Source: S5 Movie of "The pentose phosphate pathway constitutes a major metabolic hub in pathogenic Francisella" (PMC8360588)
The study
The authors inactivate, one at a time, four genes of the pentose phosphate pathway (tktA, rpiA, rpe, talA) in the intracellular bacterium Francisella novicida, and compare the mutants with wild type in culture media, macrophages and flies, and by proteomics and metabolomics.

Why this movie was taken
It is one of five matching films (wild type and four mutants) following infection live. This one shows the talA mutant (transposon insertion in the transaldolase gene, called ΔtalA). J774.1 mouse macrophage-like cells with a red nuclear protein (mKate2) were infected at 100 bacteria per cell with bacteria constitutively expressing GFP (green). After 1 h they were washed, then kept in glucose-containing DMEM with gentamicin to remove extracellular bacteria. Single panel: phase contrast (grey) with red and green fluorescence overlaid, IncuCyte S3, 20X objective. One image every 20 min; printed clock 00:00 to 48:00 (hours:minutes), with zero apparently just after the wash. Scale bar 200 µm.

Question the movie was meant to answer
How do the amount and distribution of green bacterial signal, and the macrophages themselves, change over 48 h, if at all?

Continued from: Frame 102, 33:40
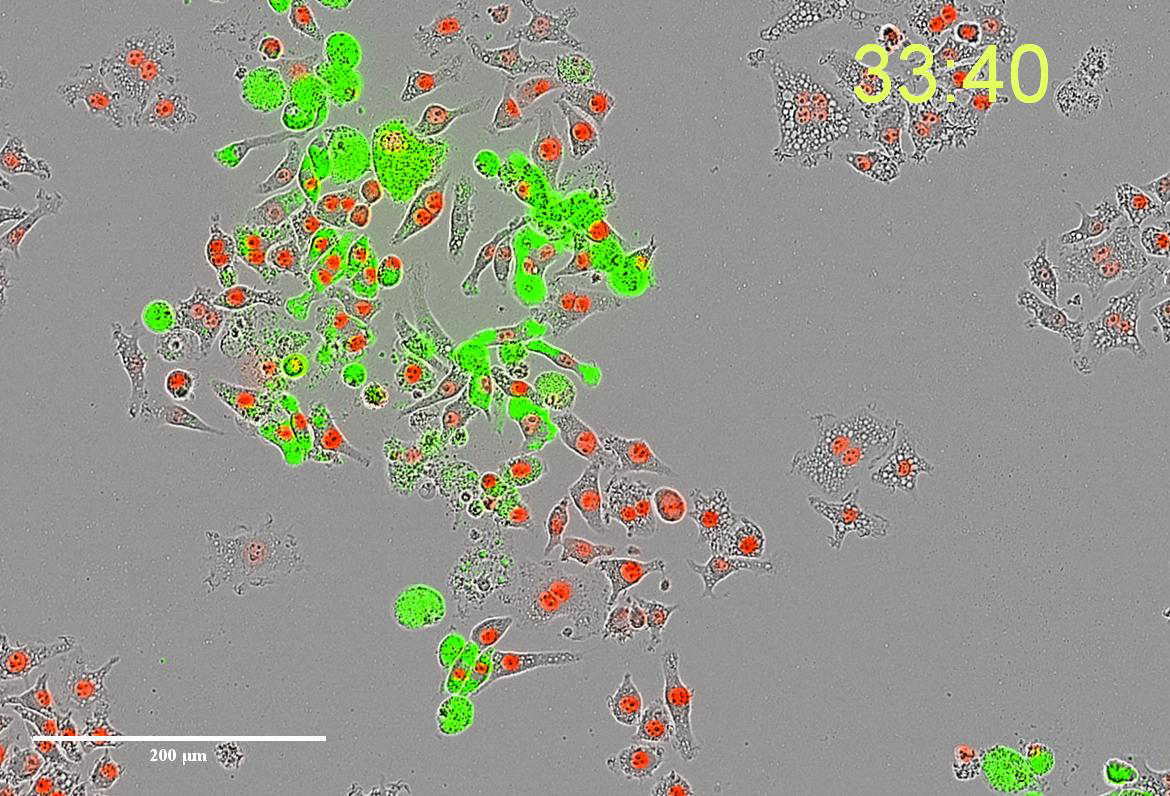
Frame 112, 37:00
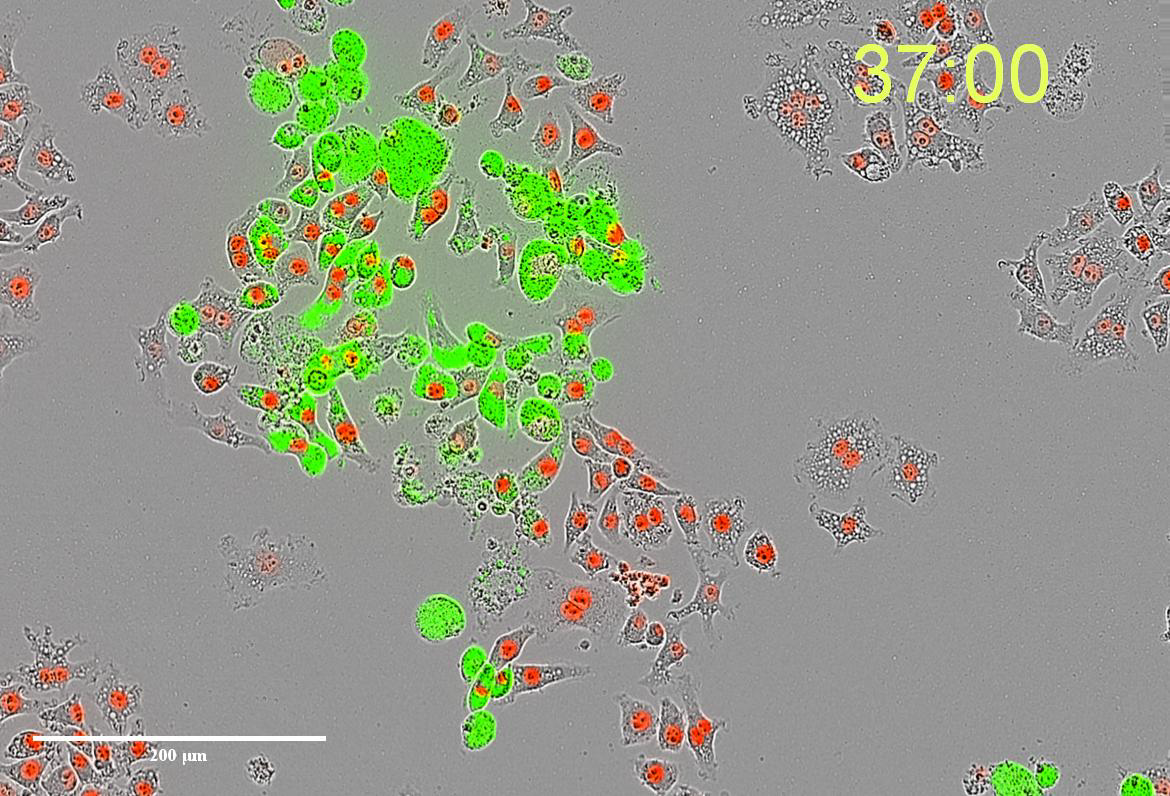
The ΔtalA-loaded macrophages keep dying by ballooning. The large second-round host beside the upper corpse remains a dense, GFP-filled body while the mKate2 left in its shrunken nucleus fades slowly, still detectable at 36:00 and almost gone by 37:00. Abrupt membrane failure is thus followed by slow loss of the last nuclear protein, while the bacteria stay put. In the right-hand group, extended hosts retract; two become round between 36:20 and 37:00, with pale nuclei that have lost most mKate2 while GFP stays inside.

Bacteria also keep gaining ground nearby. A vacuolated macrophage just left of that group gathers more grains, its GFP-positive area almost doubling since 33:40, and touches mKate2-bearing fragments of a spindle-shaped neighbour that breaks up at about 35:00. A binucleate macrophage beside the second-round corpse begins to fill only by 37:00. Both fit growth of newly acquired bacteria, with uptake of debris as an alternative.

A GFP-negative macrophage beside the infected zone behaves differently: it is round with diffuse mKate2 at 34:20 to 34:40, as on entering mitosis, then from 35:00 breaks into a cluster of mKate2-bearing lobes that stay together. A failing division with persistent blebbing, or apoptosis, could produce this; kept mKate2 argues against lysis. Its neighbours and the distant right-hand cells remain GFP-negative, so infection is still patchy.

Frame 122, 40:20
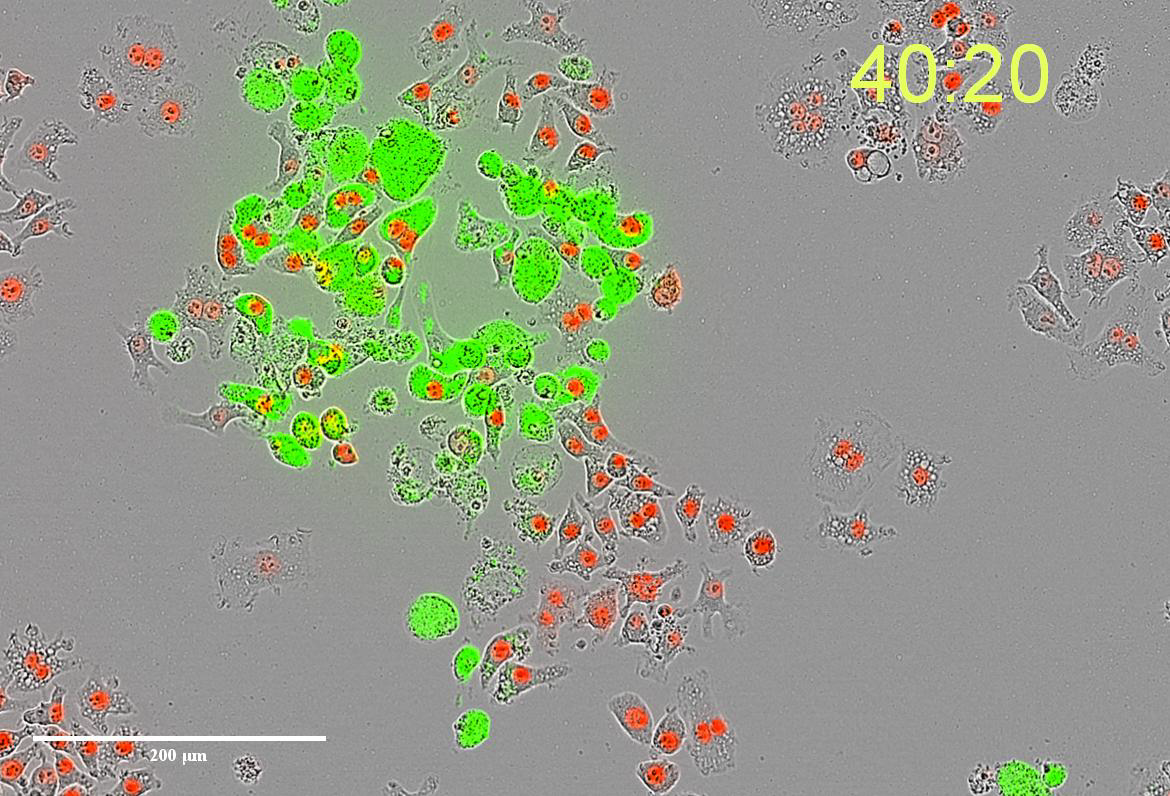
The ΔtalA infection keeps killing hosts at its edge, while macrophages beside it, and one infected host, still divide. Below the dense cluster, a lightly loaded macrophage swells with diffuse mKate2 at 38:00, then fades to a rounded ghost holding sparse GFP grains by 40:20. This again fits lysis without a heavy load. In the lower left of the cluster, an extended host loses nuclear mKate2 at 38:00 and rounds into a GFP-filled body by 38:40. The elongated host beside it instead rounds at 39:20 with diffuse mKate2 and GFP gathered on one side, and by 40:20 has split into a GFP-rich and a GFP-poor body, as expected if an infected macrophage divides and hands most bacteria to one daughter. Higher in the cluster, another mixed host appears to balloon by 40:20, while the binucleate macrophage below the upper corpses fills with GFP around intact nuclei.

The large binucleate, GFP-negative macrophage rounds with diffuse mKate2 at 38:00; several spread cells replace it by 38:40, probably after a multipolar division, with mKate2 re-entering nuclei. Next to it, the mKate2-bearing lobes draw together between 38:00 and 38:20 into one spread cell with a lobed or multiple nucleus. No neighbour moves onto them, so they were most likely a living, blebbing macrophage whose division failed. Distant right-hand cells remain GFP-negative.

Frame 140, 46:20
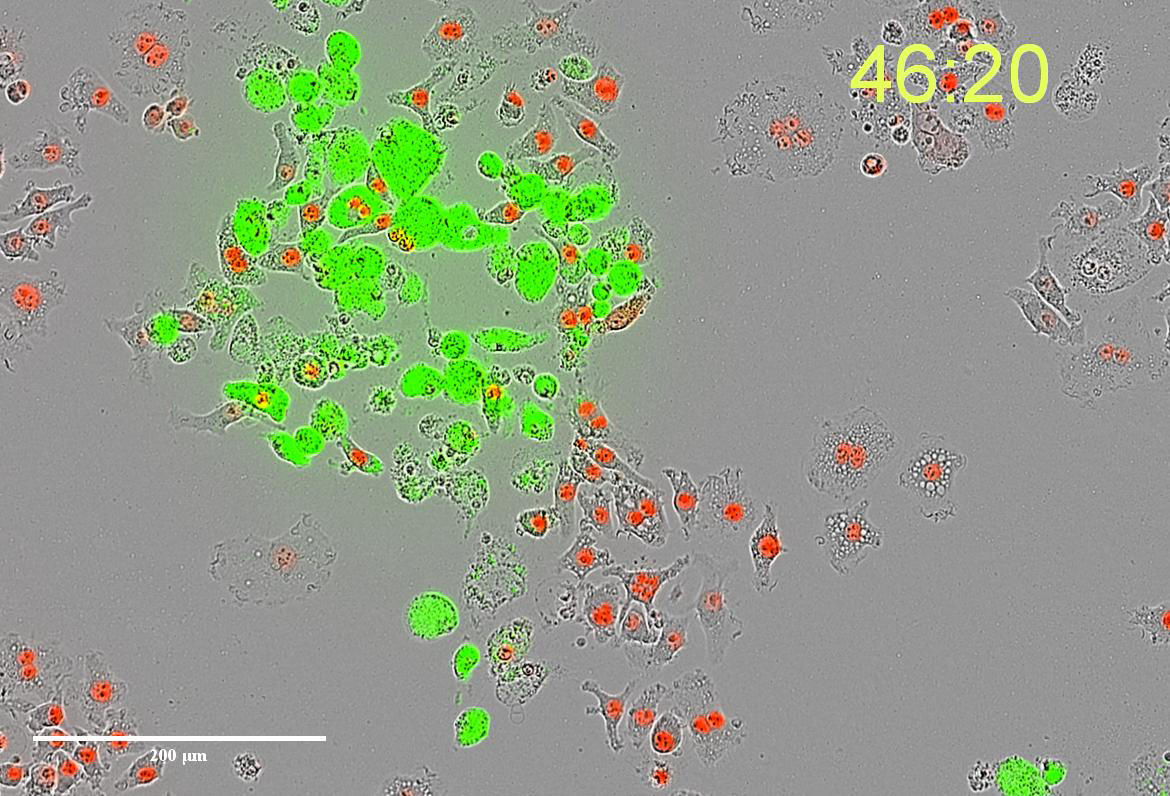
The ΔtalA bacteria are now killing hosts faster than new ones fill: GFP-positive area stops growing after about 42:00 to 44:00, while mKate2-positive area falls by roughly a fifth between 42:00 and 46:00. The pear-shaped, binucleate host below the large upper corpse keeps bright nuclei until 44:40; they condense by 45:00, and by 45:20 it has ballooned and lost most mKate2, fitting abrupt lysis after long bacterial accumulation. At the cluster's right edge, another filled host shrinks, rounds and breaks down between 44:40 and 45:20, and a neighbour with little or no GFP swells with diffuse mKate2 in the same interval. By 45:40 a binucleate macrophage lies on GFP clumps at that spot, the clearest sign yet of bacteria released to a neighbour.

Two lightly loaded macrophages near the lower corpses swell with diffuse mKate2 in turn, at 42:20 and 45:00, leaving grainy ghosts. A neighbour without visible GFP also lyses at 42:20; it is one of the cells left by the multipolar division, so faulty chromosome segregation is as plausible as undetectably few bacteria. Diffuse mKate2 alone does not establish imminent lysis: one such cell beside the right-hand group persists and elongates.

Distant macrophages remain GFP-negative, though one in the far-right group loses its mKate2 at 44:40, so not every death can be assigned to infection.

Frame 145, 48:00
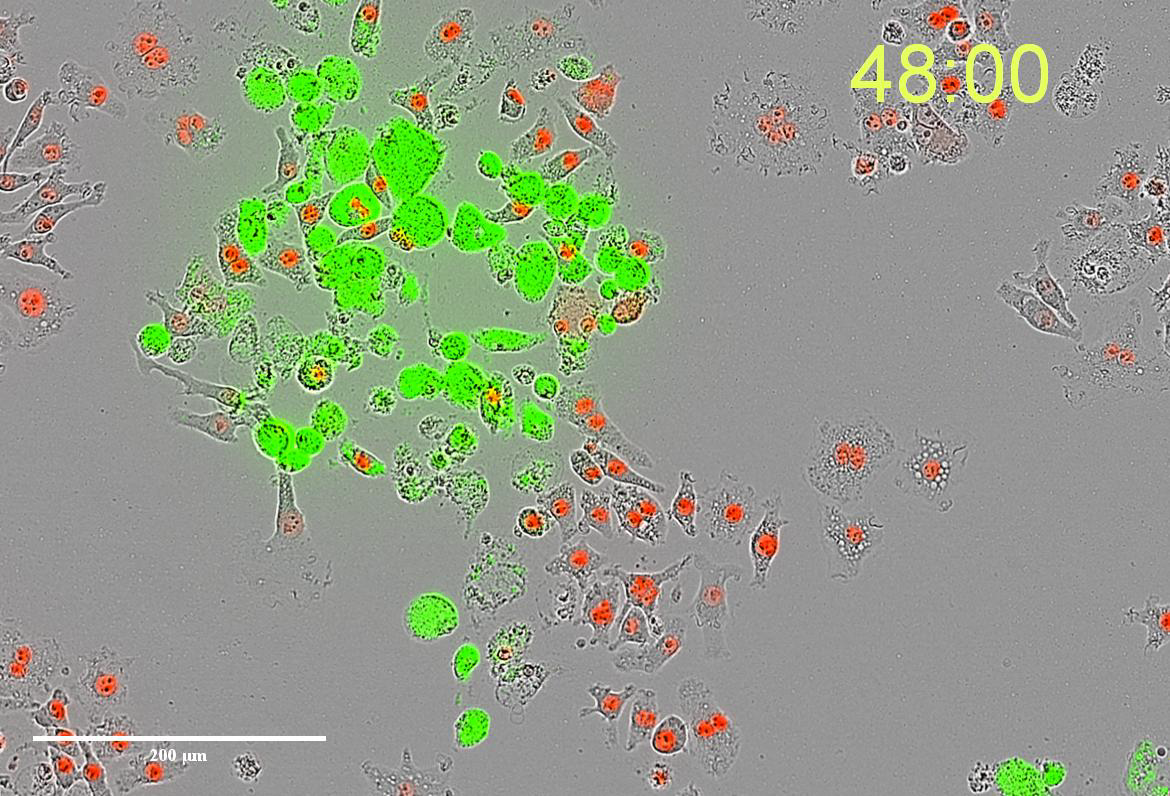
The ΔtalA infection ends the film still active: hosts lyse at its edge while uninfected macrophages come into contact with the corpses. The filled host at the lower left of the cluster, with a clear nucleus at 46:20, balloons and loses mKate2 by 46:40, placing membrane failure within 20 minutes. A spread, pale, GFP-negative macrophage below then polarises and moves up, touching these corpses by 47:20, perhaps drawn by signals from dying cells. This is a plausible route to new infection, though no transfer is seen.

The binucleate macrophage lying on GFP clumps at the cluster's right edge releases mKate2 into its cytoplasm by 47:00 without rounding, so mitosis is unlikely. Its nuclei pale, which fits the start of lysis soon after contact with bacterial remnants, although it has not ballooned by 48:00. To the upper left, three compact mKate2-positive bodies at 46:20 become one spread cell with three nuclei and sparse GFP grains by 46:40, probably failed cytokinesis.

Distant right-hand macrophages remain GFP-negative. Over 48 h, transaldolase loss allows intracellular growth, host killing and local spread; comparing efficiency requires the wild-type film.

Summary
The ΔtalA bacteria grow inside a minority of macrophages, kill them and spread locally. GFP becomes detectable at 3 to 4 h in a few hosts and fills several of them by 12:00, a delay consistent with phagosomal escape and then cytosolic growth, although the compartment is not resolved. Until about 17:00 the hosts mostly stay intact while GFP-negative macrophages migrate and divide. From 17:20 onward, loaded hosts balloon or collapse. They lose mKate2 but often keep GFP, as expected if the membrane fails while bacteria stay trapped. Neighbours then gain GFP through at least two visible routes: a macrophage encloses a whole GFP-filled body by 26:40, and dividing infected macrophages pass most of their GFP to one daughter (19:40, 40:20). One large macrophage beside a corpse goes from scattered grains at 24:00, through a twelvefold rise by 27:20, to membrane failure between 33:20 and 33:40, the best evidence for a second round of growth. GFP-positive area levels off after about 42:00 while mKate2 declines, and by 46:20 to 48:00 most GFP lies in corpses. Pyroptosis is a plausible mode of death but is not shown.

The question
The movie answers it clearly for this mutant. GFP rises from undetectable at 00:00 to strong signal in scattered hosts at 18:00, then to expanding clusters at 30:00 and 37:00, covering about 8.5% of the field from 42:00 to 48:00. The distribution stays patchy: the distant right-hand macrophages never become GFP-positive. Losing transaldolase therefore does not abolish intracellular growth or killing. In the matching wild-type film GFP becomes clear only at about 10 h and covers 2.8% of the field at 48:00, so nothing here suggests that ΔtalA grows less well than wild type. In the ΔtktA film almost no GFP appears in 48 h. These are single fields with different cell densities and different chance numbers of founder hosts, so they do not show that ΔtalA grows faster. GFP brightness is also an imperfect count of live bacteria, since dense signal saturates and corpses retain it.

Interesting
1. GFP-filled corpses persist for many hours; the rounded body near the lower foci remains from about 23:00 to 48:00. They could shelter bacteria from gentamicin and seed neighbours. Persistence is certain, viability is not. Test: sort corpses and plate them, or use a growth-dependent reporter, and add fresh macrophages.

2. Lightly loaded macrophages sometimes lyse (21:40, 28:40, 32:00, 38:00, 42:20 and 45:00), some in the same 20 minutes as a touching or nearby cell. A few bacteria degraded in the cytosol might trigger the AIM2 inflammasome, which detects cytosolic *Francisella* (PMC3633939), or dying neighbours might harm them. A few GFP-negative macrophages also lose mKate2, one of them far from the foci, so some background death is likely. Confidence in the deaths is high, in the cause low. Test: propidium iodide imaging in AIM2- or gasdermin D-deficient macrophages, with uninfected controls.

3. Many GFP-negative macrophages become large, vacuolated and multinucleate by 30:00 to 48:00. Two apparent failed divisions (34:20 to 38:20 and 46:00 to 46:40) support division failure, though fusion could contribute. Large, multinucleate macrophages are also frequent in the ΔtktA film, where almost no GFP appears, so bacterial growth is probably not needed and culture ageing is a simpler explanation. Test: track nuclei in uninfected cultures, and mix two nuclear labels to detect fusion.

